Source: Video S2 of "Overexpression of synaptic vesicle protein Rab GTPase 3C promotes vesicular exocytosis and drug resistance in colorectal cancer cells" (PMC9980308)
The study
The authors overexpress or knock down RAB3C, a small GTPase of membrane trafficking, in human colorectal cancer cell lines and examine vesicles, exosomes and drug response.

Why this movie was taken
It belongs to the nanoparticle tracking analysis of extracellular vesicles. No cells are in view: the sample is vesicles from CX-1 cells overexpressing RAB3C; Video S1 is the control group. Exosomes were purified from serum-free conditioned medium by centrifugation and a sucrose gradient. For tracking, samples were diluted 1:100 in particle-free PBS and filmed on a NanoSight NS300 (488 nm laser, sCMOS camera). Single greyscale panel; bright spots are particles in the laser light, and no specific marker is stated for this recording. The caption gives 10 s; the methods describe 60 s captures at 30 frames per second, so the exact frame interval of this file (499 frames) is uncertain. No scale bar or clock.

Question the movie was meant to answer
How many vesicle particles are in the sample from RAB3C-overexpressing cells, and how do they move, for comparison with the control?

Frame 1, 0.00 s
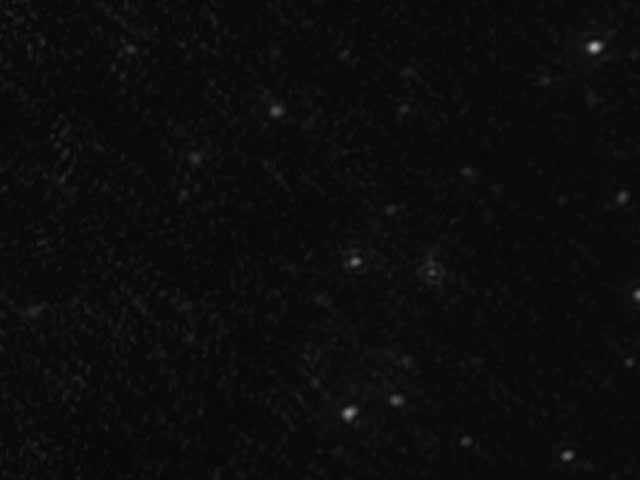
The particles here are extracellular vesicles shed by CX-1 colorectal cancer cells overexpressing RAB3C, purified and now suspended in buffer. In cells generally, exosomes form when the membrane of a late endosome buds inward; the resulting multivesicular body then fuses with the plasma membrane and releases them. RAB3 GTPases are best known for guiding secretory vesicles to that membrane, so extra RAB3C could plausibly raise vesicle output, which this sample tests against the control.

Outside the cell the vesicles have no motor or cytoskeleton. Water molecules should jostle them into Brownian motion, with smaller vesicles diffusing faster, so tracking can yield hydrodynamic size as well as number.

At this moment the suspension is sparse and dispersed: roughly fifteen distinct particles scatter the laser, well separated, with fainter candidates among them. Their unequal brightness probably reflects mixed sizes, since scattering climbs steeply with diameter, but depth contributes too: the rings around two particles suggest they lie out of focus. Without a marker, a protein aggregate or lipoprotein could pass for a vesicle. One frame reveals neither motion nor any RAB3C effect; a count per field becomes a yield only with the dilution, the amount of starting material and the control.

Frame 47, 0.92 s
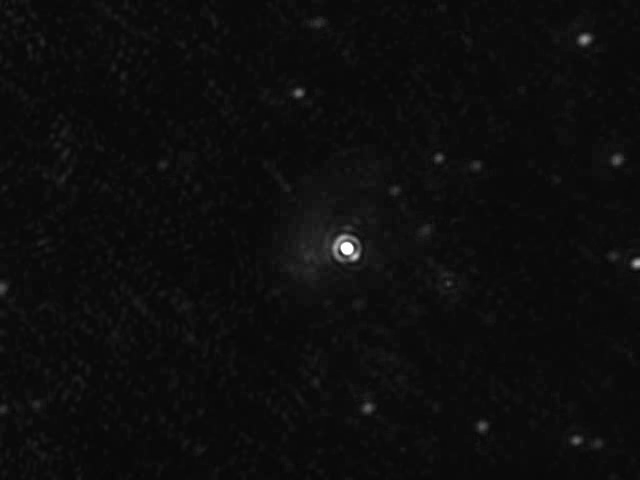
The vesicles are wandering by diffusion, as expected for particles driven only by collisions with water. Their steps differ in direction and often reverse, and neighbours do not travel together, although a weak shared drift cannot be excluded. Particles also fade in and out as they cross the thin depth of focus. Two near neighbours drew close, then only one remained; the survivor did not brighten, so one probably left the focal depth rather than fusing with it.

The central particle behaves differently. It flared and dimmed at least four times, each flare lasting only a frame or a few, and the latest is the brightest so far. It looked elongated at times and is round now, while barely moving. It is probably a large, irregular scatterer, such as a vesicle clump or protein aggregate, tumbling in the laser; axial movement could contribute. Orientation must therefore be added to size and depth as a cause of brightness. The number in view stays roughly similar, so this shows exchange through the observed volume, not new vesicle production.

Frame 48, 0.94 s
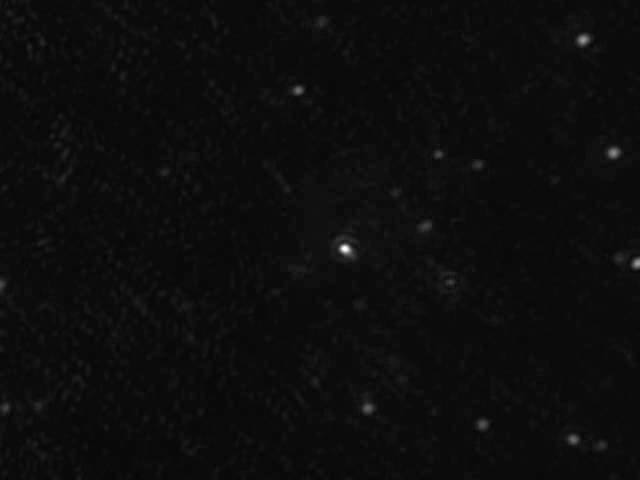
The large central scatterer lost its flare within a single frame while hardly shifting sideways. Its saturated core and strong rings gave way to a smaller, lopsided spot, and the haze around it vanished, so that haze was its own scattered light rather than a cloud of small vesicles. Diffusion is equally likely in every direction, so so small a sideways step makes a large change of depth less likely, though not excluded. This strengthens the tumbling reading: an irregular body a few hundred nanometres across would typically reorient in water within tens of milliseconds, close to the frame time. It probably did not break up, as no fragments appeared beside it.

The other vesicles kept taking small, unequal steps in different directions, as in Brownian motion. One to the right of the scatterer brightened while another nearby faded, perhaps through changes in depth. The same particles remain, so the count is essentially unchanged.

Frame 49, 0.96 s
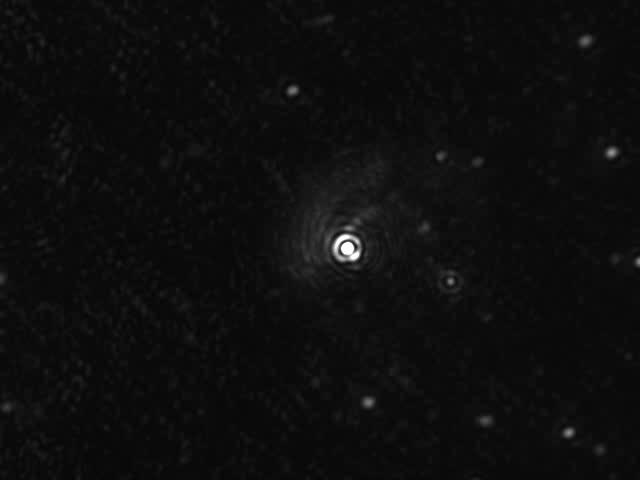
The large central scatterer flared again within one frame, regaining its saturated core, strong ring and haze while barely shifting sideways. Losing and recovering its brightness this quickly argues against break-up and fits an intact, irregular body tumbling through orientations that scatter more or less light toward the camera; fast axial movement remains possible. The brightest part of the ring lies on the same side as the lobe in the dimmer image, so the body probably has a lasting asymmetry, such as a second particle stuck to it, and may have turned only partway. The faint spots just above it appeared with the flare and are probably its scattered light rather than newly arrived vesicles.

The other vesicles still stepped in differing directions, some farther than others, consistent with diffusion. The ringed neighbour brightened almost in place while the vesicle above it dimmed. A flare like this can hide weak vesicles or create false ones, so single-frame counts near it are unreliable.

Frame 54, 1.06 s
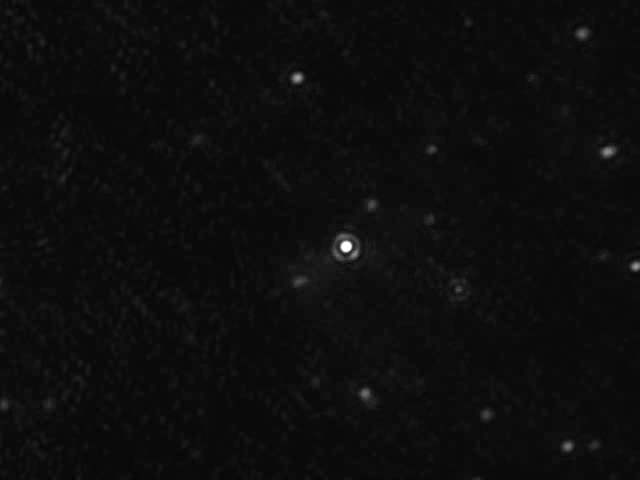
The large central scatterer dimmed over several frames this time, rather than switching within one. Its core stayed intense and its ring kept nearly the same size while fading, with little sideways movement, so a slower turn of an intact, irregular body fits better than a large change of depth. The ring is still uneven.

As its haze lifted, two faint particles became clear on either side. Neither is likely to be a fragment: both were detectable before the flare ended, and neither moved out from the body. This corrects my last note: the farther of the faint spots above the scatterer held its place and sharpened as the glare fell, so it is probably a real vesicle that was masked.

Elsewhere, one of a pair faded from view, while the ringed neighbour moved away and lost its core brightness, probably going further out of focus. More vesicles stepped upward than downward, but several went the other way, so diffusion still dominates, perhaps with slight drift.

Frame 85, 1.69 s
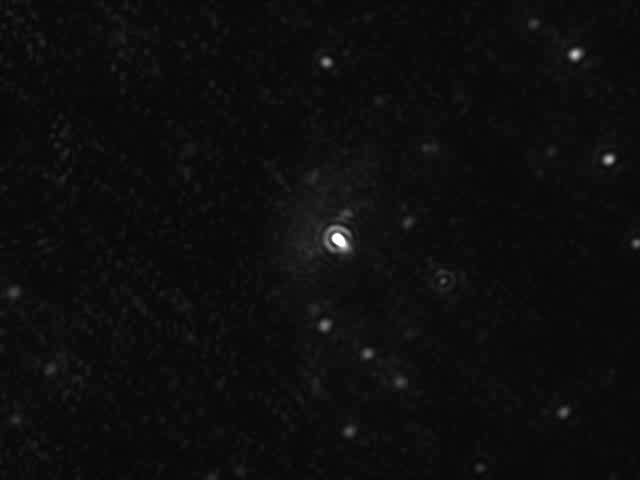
The vesicles keep diffusing independently. Below the large scatterer, one vesicle moved mostly down while its neighbour moved mostly up, so the slight upward drift I suggested earlier was probably chance. Others wandered and reversed. At the lower right, the brighter of a close pair apparently left the field, while its fainter partner moved up and brightened, probably nearing focus. Faint vesicles also came into view elsewhere, so a steady count can hide turnover of individuals.

The scatterer remained intact and moved much less than many vesicles, consistent with a larger hydrodynamic size. Its round core stretched along one axis, briefly became two-lobed, looked round again, then flared along a different axis. This change of axis strengthens the case for a tumbling, irregular body, perhaps two or more stuck particles. The ringed neighbour also moved little, so its faintness probably reflects defocus rather than small size. The vesicle above the scatterer drifted close to its glare, but this view cannot show whether they touched.

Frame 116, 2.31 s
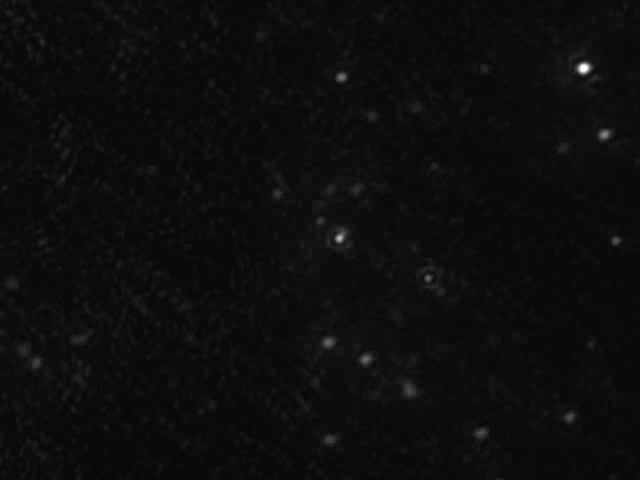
The large central scatterer is still intact and still changing orientation: it dimmed, partly flared again with its bright flank now on the opposite side, then fell to its weakest of this interval with a lobe pointing a new way. It stayed almost in place while ordinary vesicles wandered several times farther. Such small travel sits uneasily with my earlier estimate of a few hundred nanometres. Probably it is larger, so that even slight turns swing its narrow scattering lobes across the camera's view, or it is loosely held in place; I cannot tell which.

With its glare down, faint vesicles beside and above it can now be seen. The ringed neighbour edged toward it, ending as far from its start as some ordinary vesicles, but by short steps: over five frames its mean-square displacement was about a quarter of theirs. That supports a slow, large body, because diffusion slows in proportion to hydrodynamic diameter. The three vesicles below wandered and reversed without merging; the rightmost became smeared, perhaps from fast movement or a second vesicle overlapping it. The vesicle at the far upper right brightened progressively, probably nearing focus. Diffusion and turnover in depth continue.

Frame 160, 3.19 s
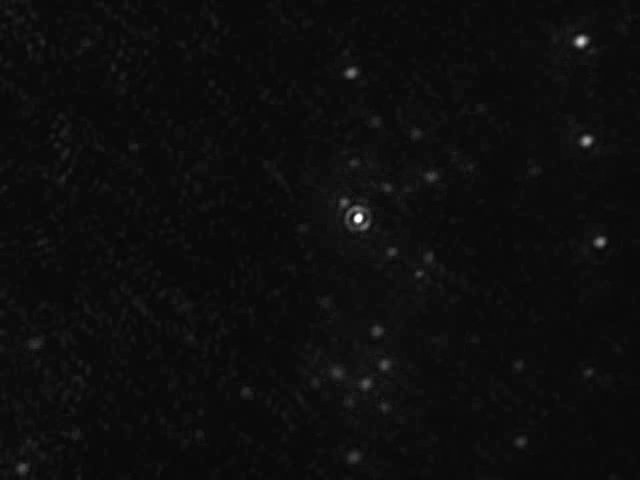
The large central scatterer is diffusing freely after all: over this interval it moved up and to the right about as far, net, as several ordinary vesicles, so my suggestion that it is loosely held now looks unlikely. Its individual steps stayed short but mostly added up in one direction. Bulk flow does not explain this, because other vesicles moved left, up or down. A chance run of Brownian steps in a large, slow body fits best. Meanwhile it went from lobed to round, faded, stretched, then flared, consistent with continued tumbling of an intact aggregate.

The far upper-right vesicle faded and then brightened again, so it probably drifted out of focus and back. The ringed neighbour lost its visible ring and dimmed, while a faint particle beside it came close and then separated, with no sign of fusion. Below the scatterer, more faint vesicles became detectable, which probably reflects entry into the focal depth rather than new release, since no cells are present.

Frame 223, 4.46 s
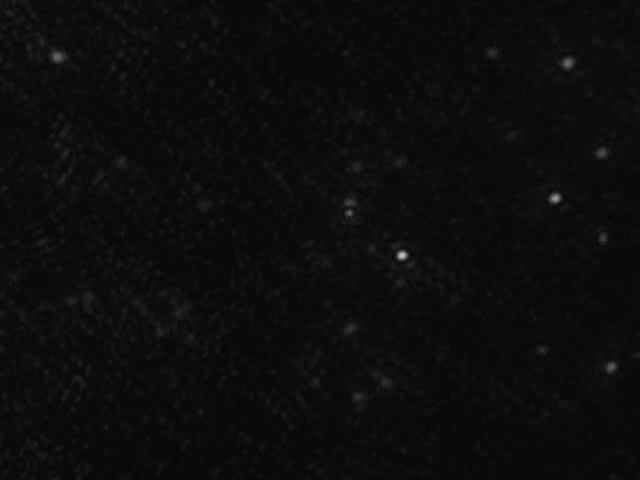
The large central scatterer probably stayed intact, although it almost vanished. It first collapsed, then flared near 3.8 s to its brightest of this interval. It next sank to faint patches for about half a second, partly recovered as a weak, uneven ringed spot in nearly the same place, faded again, and now shows as two close lobes. Recovery without fragments moving outward argues against break-up. Tumbling with interference between its parts could dim it this far, but axial movement may now contribute as well.

To its lower right, the ringed neighbour has become the brightest particle in the field, with a sharper core. It can be followed without a break from its faint, ringed state. The faint vesicle beside it passed from its upper flank to below it and faded, so the two crossed or slid past each other, and nothing indicates that they fused. The neighbour's brightening came after that, probably as it drifted into focus. Its steps stayed short, with a mean-square displacement about a fifth of that of ordinary vesicles, so it is probably a large body whose earlier faintness came from defocus.

Elsewhere, a vesicle appeared near the upper left and stayed, others visited the left edge briefly, and the cluster below thinned. Fewer distinct vesicles are visible now. With no cells here, that is probably exchange through the focal depth, so the sample's concentration needs averaging over many frames.

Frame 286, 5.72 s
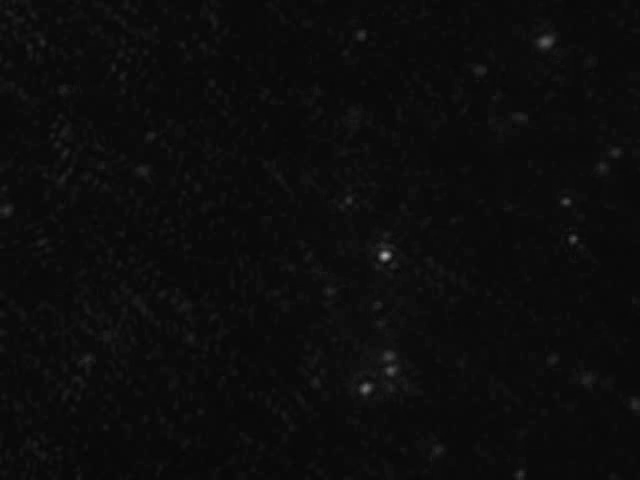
The large central scatterer is still one intact body: it faded almost to nothing several times, each time coming back near the same place as a ringed, lopsided or two-lobed spot, and has now dimmed to a speck again. No fragments spread from it, so tumbling, perhaps with some movement in depth, remains the best reading.

The bright ringed neighbour to its lower right gained intensity and a stronger ring, then dimmed while edging left in short steps, which fits a large, slow body. From about 5.2 s a fainter second spot showed close on its upper flank. It was clearest near 5.4 s, when the neighbour itself briefly dimmed, and then faded. A passing vesicle and a bright part of an uneven ring both fit; a partner separating was not seen.

The vesicle near the upper left, which I said had stayed, brightened, wandered upward and was lost. Another appeared above the neighbour and then faded, while the group below filled out again. The total in view nevertheless stayed low, because vesicles elsewhere faded or left. With no shared drift, this still looks like ordinary diffusion through the focal depth.

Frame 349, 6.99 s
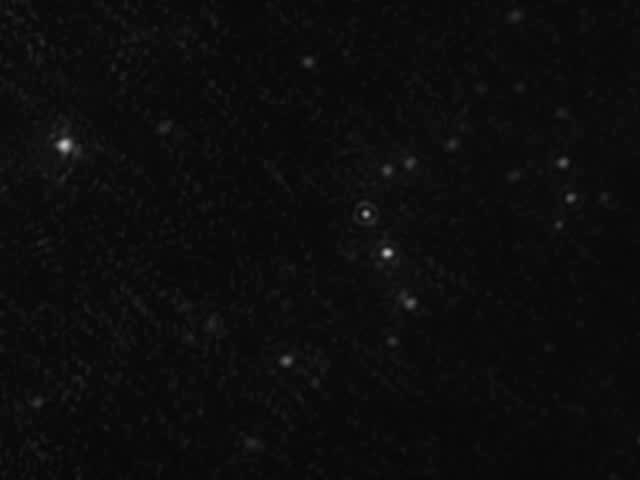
The large central scatterer recovered again, so its near-disappearances are not break-up. It rebuilt from two short bars to a stretched spot, flared strongly with a bright ring near 6.2 s, faded almost completely, then returned as a sharp core inside a nearly even ring. Two-part shapes still fit a tumbling aggregate, but such a symmetric pattern suggests that axial movement matters more than I first allowed; an end-on orientation could also look round.

Its bright neighbour brightened and dimmed with little net movement, as expected of a slow, large body. Near 6.0, 6.1 and 6.6 s a fainter spot showed against it, each time on a different flank. An uneven body turning would do this, as would vesicles passing close by; none was seen to move clear as a separated partner.

On the right, three vesicles converged and then separated, so a close approach, perhaps at different depths, need not mean adhesion. The brightest vesicle below wandered far left while another left the field to the right, arguing against common flow. On the far left, a particle appeared and later flared; probably a vesicle entering focus, although one continuous identity is uncertain.

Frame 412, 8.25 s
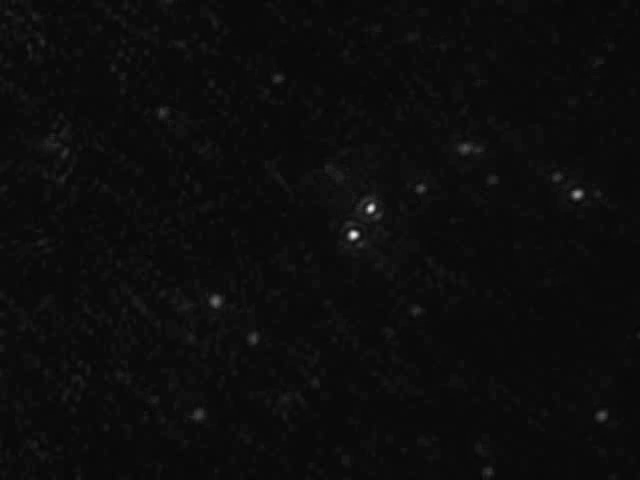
The two large scatterers are diffusing as separate bodies: the bright neighbour came close to the central one, nearest at about 7.4 s, then they moved apart, so no lasting adhesion formed. The neighbour supplied most of the approach, travelling about as far, net, as some ordinary vesicles. Its five-frame mean-square displacement rose to about half of theirs, still smaller, so it remains a slow body whose short steps happened to add up; this is a large excursion for it, and a weak attraction cannot be excluded. It peaked in brightness just after the closest approach while the central body was faint. A faint particle beside it could be a former partner or a passing vesicle; the frames do not settle which.

The central body again broke into dim patches and recovered almost in place, first round and ringed, then elongated, still consistent with an intact, tumbling aggregate. Both bodies now have a brighter ring segment on the same side, so the uneven ring I took as the central body's asymmetry may be partly optical.

The far-left flare faded within a few tenths of a second, probably by leaving focus, while other vesicles wandered in differing directions. Such turnover adds no vesicles to the sample.

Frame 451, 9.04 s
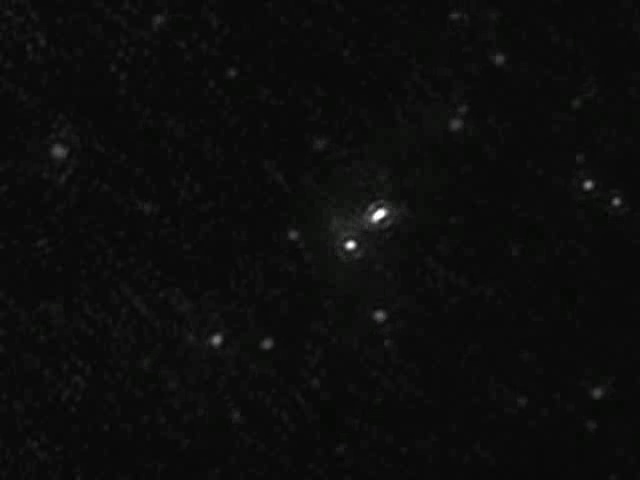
The two large scatterers are flickering independently, which points to processes within each body rather than a change in the laser or a shared shift of focus. The central one dimmed, flared with a round ringed core, dimmed and flared again, now elongated, while its neighbour was often bright when it was weak. The neighbour's core stayed compact as the central one stretched, so the elongation is unlikely to be an optical artefact and still fits an irregular, tumbling aggregate.

The neighbour also dimmed, with its core stretched sideways, then recovered almost in place. It too is probably irregular, perhaps a lasting vesicle pair, though defocus could contribute. The two bodies ended farther apart, still unattached.

At the far right, two vesicles came close and then separated, as did a pair at lower left, so neither shows adhesion. The vesicle below the scatterers wandered left, one at lower left faded, and another appeared at far left: ordinary exchange through the focal depth.

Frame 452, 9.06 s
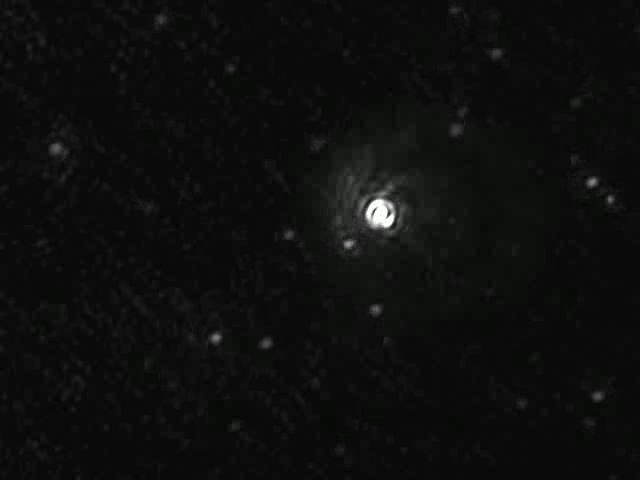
The large central scatterer is probably still turning as one intact, irregular body. Within one frame it flared strongly while barely shifting, its core now enclosed by a thick, broken ring. The two dark gaps flank the core and run roughly along the axis of its previous stretched shape, so its orientation may have changed only slightly. In an object this large, a small tilt could swing a strong scattering lobe toward the camera. Saturation obscures the true outline, and axial movement remains possible, though a large depth change this fast seems less likely.

Its neighbour dimmed sharply almost in place in the same frame, while most other vesicles changed little. These opposite changes again argue against a laser fluctuation and fit independent turning. The streaked haze is probably scattered light, not new vesicles.

Ordinary vesicles took small steps in differing directions. The close pair at far right drew nearer but stayed separate, and the recognisable population is essentially unchanged.

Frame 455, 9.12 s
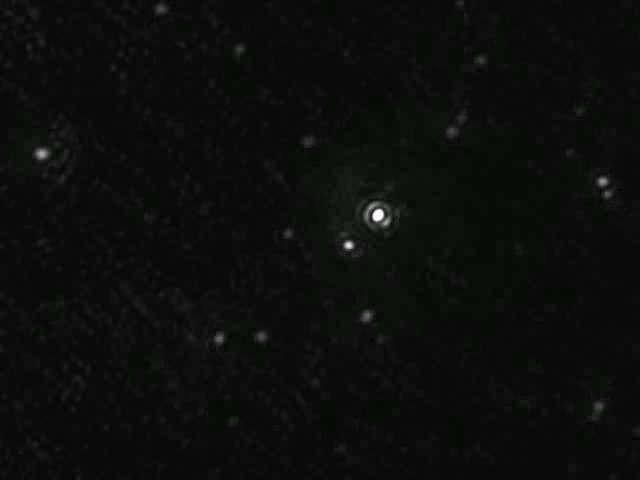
The large central scatterer is still intact and losing its flare, probably by turning out of a strongly scattering orientation. Most of the loss came in the first frame, then slowed. The core barely moved, and its ring kept nearly the same radius with the brighter segment on the same side, which fits a slight tilt better than a large depth change. A continuous dark gap now separates core from ring, so the broken ring I described was probably partly saturation bridging that gap and is weak evidence for orientation.

Its neighbour first stayed dim and stretched, then became bright and compact almost in place, a frame after the main drop. That delay again supports independent turning, though defocus could contribute.

The vesicles at far left, upper right and below wandered left, while others went right or up, so diffusion explains this better than flow. The far-right pair closed to near contact, and the lower-right pair now almost overlaps; different depths could explain both, so adhesion is not shown.

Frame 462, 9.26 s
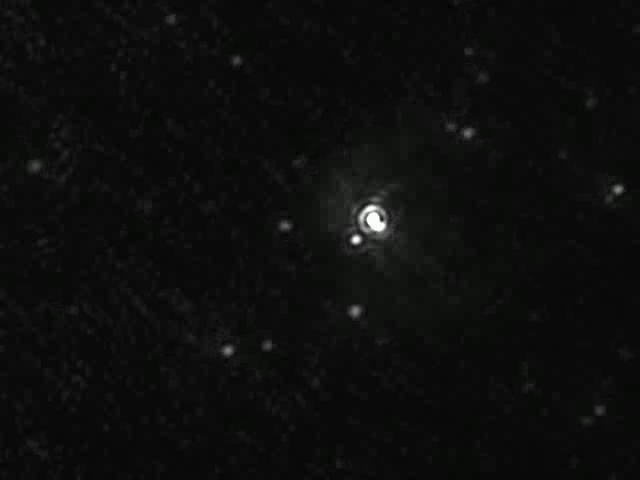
The large central scatterer is probably still tumbling intact: its core stretched into two lobes, became compact and round again, dimmed, then flared in the last frame. The two-lobed shape is the better evidence for an irregular body. The final lobe lies almost crosswise to it, but where the ring was already brightest, so saturation joining core to ring could create it.

The bright neighbour closed about a third of the distance between them. Its steps supplied most of the approach, while the central body moved slightly toward it. Their cores remain distinct, and one earlier approach ended in separation, so this is not yet evidence of attachment.

At far right and upper right, two vesicle pairs merged into single spots and then separated with their relative positions changed. They probably passed each other, perhaps at different depths, without lasting adhesion. The overlapping lower-right pair also seems to have separated. The far-left vesicle dimmed abruptly but remains faintly visible, probably slipping out of focus.

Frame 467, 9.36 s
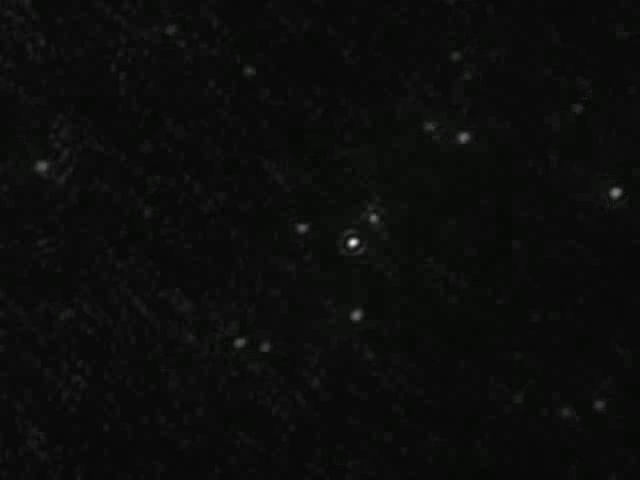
The large central scatterer has again turned through weak and strong orientations while probably staying intact. It flared, fell within one frame to a lopsided spot, briefly regained a round, ringed core, then faded to a speck, with almost no sideways movement and no fragments leaving it. The lobe kept its direction through the flare and was still visible once the glare fell, so saturation alone, which I suggested last time, is a less likely cause. The ring was also brighter on that side, however, so an optical contribution remains.

The bright neighbour came slightly closer, then moved back beyond its starting separation. This second approach therefore also gives no evidence of lasting attachment. It dimmed and stretched during the flare, then brightened and regained its ring, consistent with turning or changing depth.

The upper-right and lower-right pairs moved farther apart, while the lower-left pair converged, so these vesicles still diffuse independently. The fainter far-right partner disappeared, probably leaving focus or overlapping its companion.

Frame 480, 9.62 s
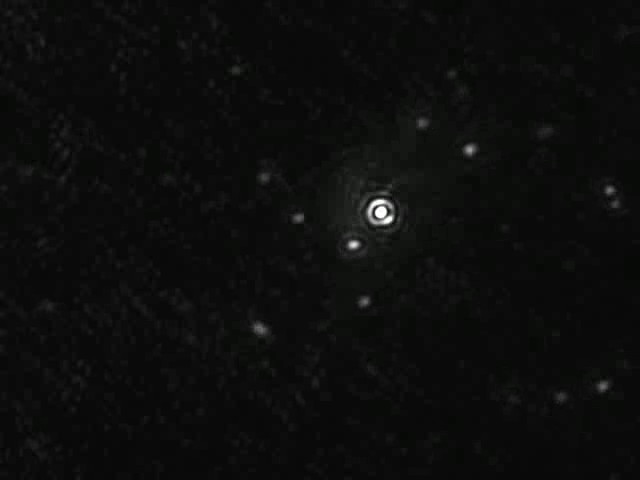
The large central scatterer is probably still one intact body. From a speck it regained a ringed core, showed a lobe on the neighbour-free lower-right side, stretched along a roughly crosswise axis, then flared with a round core inside a nearly complete saturated ring. The changing axis fits tumbling, but the symmetric ending could be an end-on orientation or a change of depth. Its neighbour dimmed and stretched in two directions, and the pair ended farther apart, still unattached.

The lower-left vesicles met and overlapped, leaving one elongated spot whose axis swung round. A rotating doublet is possible, but so is a passage at different depths; earlier overlaps ended in separation, so adhesion is not established. At far right, a faint partner emerged beside the brighter vesicle, which favours overlap over loss of focus as the explanation for its earlier disappearance.

The far-left vesicle faded while another appeared above and left of the scatterers. Diffusion through the focal depth therefore continues to exchange the vesicles being counted.

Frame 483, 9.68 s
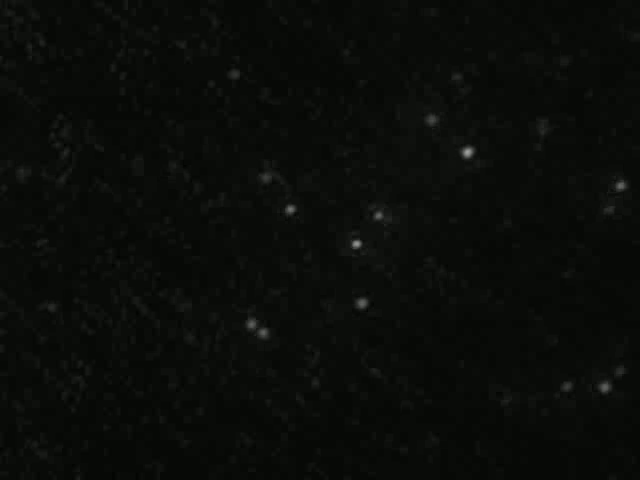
The large central scatterer is probably still one intact body, turning out of a strongly scattering orientation in two abrupt steps. It lost most of its flare within one frame, held a ringed core through the next, then collapsed to a faint speck almost in place, with no fragments leaving. Its neighbour first became brighter and more compact, but then dimmed in the same final frame. Most other vesicles, including the bright one at upper right, kept their intensity, so a laser drop is unlikely. One shared dimming could be coincidence and does not show that the two bodies are linked.

The elongated lower-left spot resolved into two vesicles, which weakens the rotating-doublet reading and favours overlap, although they remain close. The far-right pair moved farther apart, and a faint particle became visible beside the bright lower-right vesicle, through entry into focus or the end of an overlap. Independent diffusion therefore continues to change how many vesicles can be resolved, without showing that any were added.

